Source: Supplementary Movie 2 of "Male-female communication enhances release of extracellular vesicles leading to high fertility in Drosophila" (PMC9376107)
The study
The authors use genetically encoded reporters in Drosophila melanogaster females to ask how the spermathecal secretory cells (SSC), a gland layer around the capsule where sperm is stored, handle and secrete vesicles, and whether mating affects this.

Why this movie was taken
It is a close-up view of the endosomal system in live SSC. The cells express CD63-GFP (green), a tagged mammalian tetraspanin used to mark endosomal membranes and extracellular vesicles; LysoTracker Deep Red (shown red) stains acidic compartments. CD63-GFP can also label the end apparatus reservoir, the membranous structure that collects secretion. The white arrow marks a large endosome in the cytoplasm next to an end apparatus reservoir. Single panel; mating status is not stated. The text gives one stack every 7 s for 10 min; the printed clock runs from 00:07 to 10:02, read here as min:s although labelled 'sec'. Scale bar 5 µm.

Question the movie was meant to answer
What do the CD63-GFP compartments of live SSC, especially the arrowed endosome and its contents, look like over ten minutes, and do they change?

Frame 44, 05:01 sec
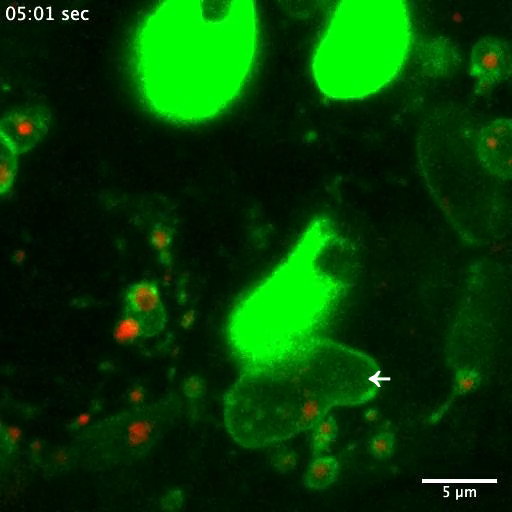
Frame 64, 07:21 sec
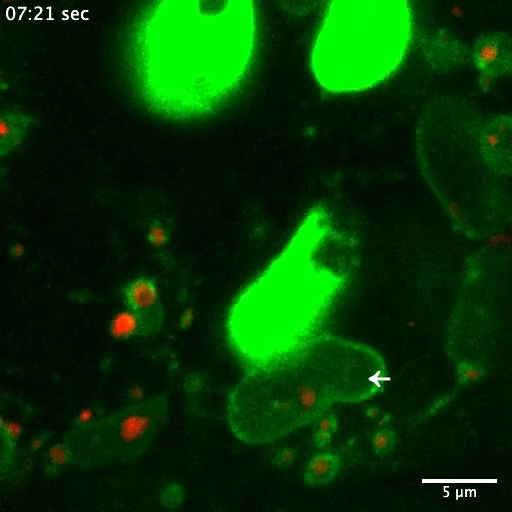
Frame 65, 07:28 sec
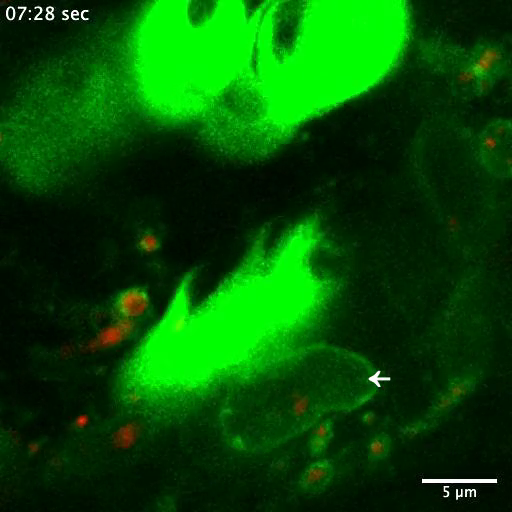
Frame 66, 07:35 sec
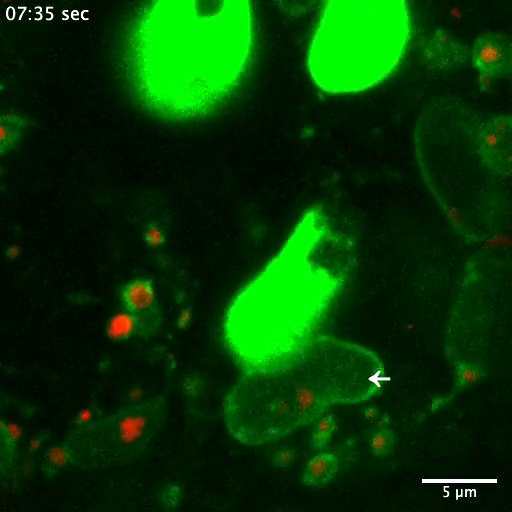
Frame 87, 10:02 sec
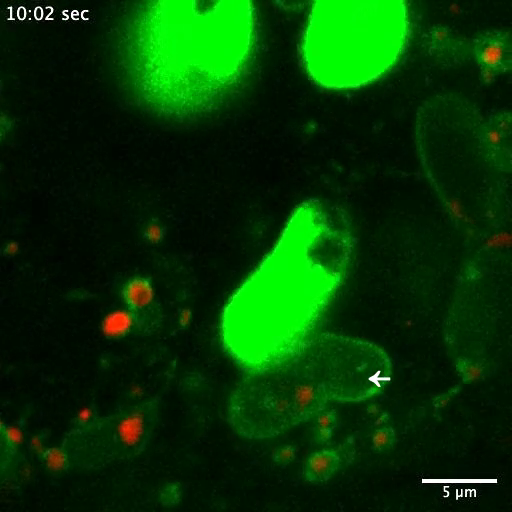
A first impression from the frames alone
Restless CD63 puncta share one endosome lumen with a punctum that stays put beside an acidic spot. Seen: from about 04:19 most lumen puncta cannot be re-found after seven seconds. One punctum about 0.5 µm from a faint LysoTracker spot holds its place, even through the 07:28 swing. The contrast persists from 07:42 to 09:55, when the tissue hardly moves, so focus jitter is a poor explanation. Established: vesicles free in a watery lumen would diffuse this far within one interval without motors. Inference: the lumen holds free intraluminal vesicles or clusters plus an anchored or much larger body. The anchor could be a tether, a dense core or an internal acidic compartment. It is the steady punctum, not the moving ones, that needs explaining.

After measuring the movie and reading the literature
One glowing dot stays fixed among moving ones
Within the outline of one large gland-cell compartment most glowing specks cannot be found again after seven seconds, but one speck beside a weakly acidic spot stays put for about six minutes; without depth images it cannot be said whether it is inside the compartment or stuck to its wall.

Whether the steady speck lies inside the endosome cannot be tested here, because the movie has no depth information. What can be tested is whether one speck stays while others go, and that holds, for one speck in one endosome of one movie.

Spermathecal gland cells contain large CD63-marked endosomes. The authors say the specks in the arrowed one move and might be intraluminal vesicles. The file plays one recording twice, and the copies agree on the detail inside the endosome, so the specks are not compression noise. From frame 36 to 87 the steady speck is detected in 51 of 52 frames and moves no more than 0.3 µm in 49 of 49 frame steps once tissue motion is removed. Of 63 other detections, only about 15 (24%) are found again within 0.3 µm after seven seconds; chance gives 5%, and brighter specks do no better. Vesicles outside the endosome, found by the same search in the same frames, return 78-86% of the time. Focus jitter is therefore a poor explanation.

Three details differ from the first reading. The distance to the faint acidic spot is about 0.6 µm. The speck is not resolved in the 07:28 frame and is back in place in the next. It also creeps by about half a micrometre over the first three to four minutes.

In the last two and a half minutes the speck is locked to vesicles outside the endosome within 0.05 µm sideways, better than to the endosome's left edge. A body on the roof or floor, or in the cytoplasm against it, is the simplest reading, at about even odds. Movie 1 shows two CD63 bodies held on an endosome wall in all 29 frames. Evidence against a rigid wall bond is that both imaged edges shift right while the speck shifts left. A correlation I first took as depth evidence vanished after removing the slow trend. An anchored body within the lumen remains possible, at about one in three.

The moving specks fit loose vesicles or clusters, but diffusion was inferred, not measured, and nothing here identifies an anchor.

The paper reports the motion; its figures opened, including Supplementary Figs 3 and 4, do not track specks or show a fixed one. The nearest opened paper, on male secondary cells, already describes mobile cores, vesicle chains to the wall and docked acidic compartments. What is left as new is this single measured contrast. A z-stack through the endosome would place the speck.

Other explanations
1. Intraluminal but anchored (tethered vesicle cluster, vesicle chain, dense core): about 33%. For: lies well inside the outline, amid lumen haze of 53 against 18 in cytoplasm; vesicle chains to the wall are described in male secondary cells. Against: no tether or core seen; does not follow the imaged edges. 
2. Unattached but very large or in gelled lumen: about 8%. Against: no detectable motion over 84 s, while other spots of similar apparent width (about 0.5 µm) and equal green leave 0.3 µm in 7 s. 
3. Restless spots due to noise, compression or focus jitter: about 5%. Against: copy agreement, no negative peaks, external vesicles re-found. 
4. Restless spots are sections of a waving wall: about 4% for central ones; likely for some at the left and lower-left edge. 
The punctum being itself acidic is not claimed: red 8.6 against 5.7 at other spots of equal green, but with the acidic spot 0.6 µm away.

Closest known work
Nearest opened: PMC12361456 (passages), male Drosophila secondary cells: intraluminal vesicles form chains linking the dense core to the limiting membrane, mini-cores are mobile (immobile after Appl loss), and small LysoTracker-positive compartments contact and spread around large compartments. Same: mobile or fixed contents and attached acidic bodies in giant compartments. Differs: male cells, dense cores, slower imaging. 
PMC10602379 (passages): intraluminal vesicles beside dense cores and in bridges to the wall. 
PMC7429491 (passages): CD63-GFP on wall and vesicles of non-acidic compartments and on the wall of acidic ones. 
PMC9376107 (source, opened): the moving puncta. 
PMC12712889 (abstract only): tetherin retains exosomes at the cell surface; only a possible kind of tether. 
Corrigan et al. 2014, the source's reference 16, was not available. 
Left as new: only the measured contrast between one fixed punctum and restless ones in one female spermathecal endosome.

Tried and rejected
Noise, compression, focus jitter and dimness as causes of lost puncta: not supported. Special coupling of the punctum to the faint acidic spot: not supported; steps and slow drift are as close to V1 as to that spot, and detrended brightness correlation is -0.13. Emergence with section change as depth evidence: withdrawn after detrending. Matching the 07:28 frame to an earlier focal depth: inconclusive, it matches its neighbours best. Acidic punctum: too weak. Movie 1 mid-lumen signal: wall body entering a fixed box, not used. First rim tracker failed in many frames and was replaced in a check.

